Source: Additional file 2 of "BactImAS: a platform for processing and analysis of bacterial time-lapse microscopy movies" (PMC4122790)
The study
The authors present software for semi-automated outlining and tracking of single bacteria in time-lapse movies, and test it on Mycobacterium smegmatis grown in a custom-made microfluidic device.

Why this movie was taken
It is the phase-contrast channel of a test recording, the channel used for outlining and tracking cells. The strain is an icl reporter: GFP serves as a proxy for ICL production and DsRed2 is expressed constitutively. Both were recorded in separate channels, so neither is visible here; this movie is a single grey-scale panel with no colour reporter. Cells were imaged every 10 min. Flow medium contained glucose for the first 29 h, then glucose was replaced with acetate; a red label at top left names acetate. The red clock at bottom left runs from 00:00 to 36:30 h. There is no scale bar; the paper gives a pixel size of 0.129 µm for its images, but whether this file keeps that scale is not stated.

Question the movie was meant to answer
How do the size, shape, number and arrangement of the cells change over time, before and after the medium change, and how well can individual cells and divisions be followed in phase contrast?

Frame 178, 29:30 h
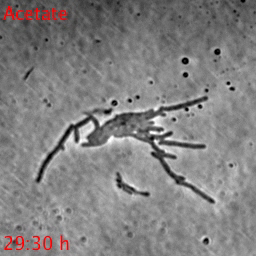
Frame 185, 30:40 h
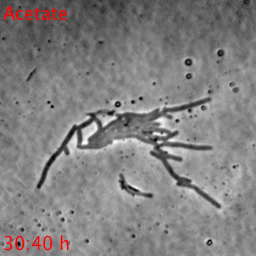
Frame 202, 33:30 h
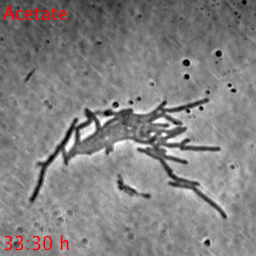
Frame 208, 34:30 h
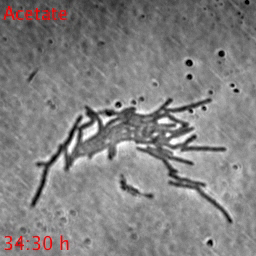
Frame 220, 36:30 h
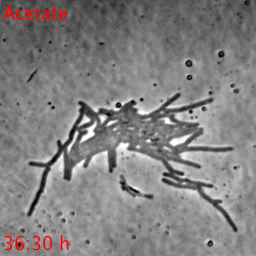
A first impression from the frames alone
One outer rod stops elongating soon after the acetate label while its relatives continue. Relative to the large round bodies, this tip hardly moves from 29:30 to 36:30, while the neighbouring middle right rod extends clearly. Before that it advanced as fast as any tip. According to the notes, its icl reporter stays low and its DsRed2 rises until GFP climbs in about the last hour. That looks like one cell with a private diauxic lag in an otherwise uninterrupted clone. Cause and effect are open: failed induction may stop growth, or a damaged cell may neither grow nor induce. Small round bodies near the tip make obstruction possible, although obstruction alone would not explain the low GFP.

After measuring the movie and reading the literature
Two sister bacteria pause after a food switch
When the food was changed from glucose to acetate, two sister bacteria at one edge of a colony stopped lengthening for about six hours and barely switched on an acetate-use gene, while three other free-growing tips kept advancing and all of the roughly 50 other outlined cells switched the gene on.

What could not be tested comes first. There is one recording, one affected pair, no glucose-to-glucose control and no viability marker, so the cause of the arrest is unknown.

The event is real. Relative to fixed bodies on the chamber floor, the upper-right tip grew at about 5.3 px/h (0.7 um/h), made its last advance at 29:20-29:30, and stayed put until about 35:40. It is the only one of four tracked free tips to stall, and neither it nor the middle tip had a slow hour in the six hours before the switch. The reader saw one cell, but the authors' outlines divide this rod at 27:40, and neither sister lengthened clearly until the end.

Fluorescence makes the pair stand out. At 33:50 its GFP/DsRed2 ratio is 0.34 and 0.35; the next lowest of 49 outlines is 1.01 and the median 1.41. At 35:50 it is again 2 of 60. The outer sister's GFP rose a little, stuck at about 40 for over three hours, then climbed to 68. A static body stayed flat or faded, so lamp or focus changes are not the cause.

My best reading is a long lag before acetate metabolism takes hold, shared by two sisters and beginning to end in the outer one. Several results limit it. The tip stopped before the pair's GFP differed from other cells, so poor icl induction is not shown to stop growth; a temporary injury would fit too. The final regrowth is only about 0.2 um, and brightening could contribute. DsRed2 roughly doubled in the pair, as expected if growth no longer dilutes it, but a strongly induced interior cell is just as red. Trapping is very unlikely: the rod had passed bodies at full speed and trapping would not lower GFP.

The source paper plots most of this. Its lineage tree contains a sister pair that stays blue and undivided after the switch, and the text notes heterogeneity between siblings without singling out this pair, its red rise or its late recovery. The nearest work I opened is in E. coli: lags after glucose-to-lactose that end with induction in each cell, and growing and dormant cells after glucose-to-acetate. What is left is one mycobacterial sister pair doing this together. The useful next test is many sister pairs across the switch, with a control switch, asking whether lag is correlated within pairs.

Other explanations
1) Temporary injury or stress arrest, with poor icl induction a consequence (0.3). For: abrupt onset in both sisters before any GFP difference. Against: DsRed2 retained and rising, cells still dark in phase contrast, full-speed growth until the switch, late GFP rise. Not excluded.
2) Mechanical trapping by round bodies (0.03). Against: the rod had grown past two bodies at full speed, the nearest is some px from the tip, the inner sister does not lengthen either, and trapping would not lower GFP.
3) Drift, focus or exposure artefact (<0.01). Against: registration, the moving middle tip, flat static-body GFP.
4) Local lack of acetate (0.03). Against: bright, growing neighbours within a few px.
5) Mutation or reporter loss (0.03). Against: late GFP rise; reporter loss would not stop growth.
Separate question, one cell or two at the moment of arrest: outlines and lineage tree say two, and a GFP step by frame 214 shows two compartments, but no separation snap is seen, so shared cytoplasm at the switch is possible (0.2).

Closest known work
Nearest: PMC3640066 (opened in passages): single E. coli, glucose to lactose, lag times up to hundreds of minutes, about 5% failing to resume, growth recovery strongly correlated with lac induction (r2 0.85). Same: delayed growth with delayed induction. Differs: organism, sugar, operon.
PMC4299493 (opened in passages): E. coli from glucose to gluconeogenic carbon including acetate splits into growing and dormant viable cells. Same kind of shift and split; differs in organism, dye-dilution flow cytometry and a large non-growing fraction.
PMC5506092 (opened in passages): single M. smegmatis growing on acetate; no arrested pair or switch reporter in the passages read.
Not opened, search openings only: PMC12858184 (E. coli persisters after glucose to fatty acid), PMC12642563 (yeast arresters and recoverers), PMC13155453 (M. smegmatis lag after inhibitor relief).
Left as new: only that one mycobacterial sister pair shows the arrest together, with per-cell timing.

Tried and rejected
First registration script failed on a library argument, redone in a check. First tip tracker failed on the middle rod, replaced in a check. Far-field background overstated and local background understated late inner-sister GFP, so rod profiles and outlines were used. DsRed2 after about 34:30 is clipped and not used. My first estimate of tip regrowth at 35:00 was too early: frame by frame it is about 35:40. The idea that high DsRed2 marks arrest was dropped, because a strongly induced interior cell is equally red. No retrieved source gave a DsRed2 maturation time. Growth of crowded interior cells was not measured.

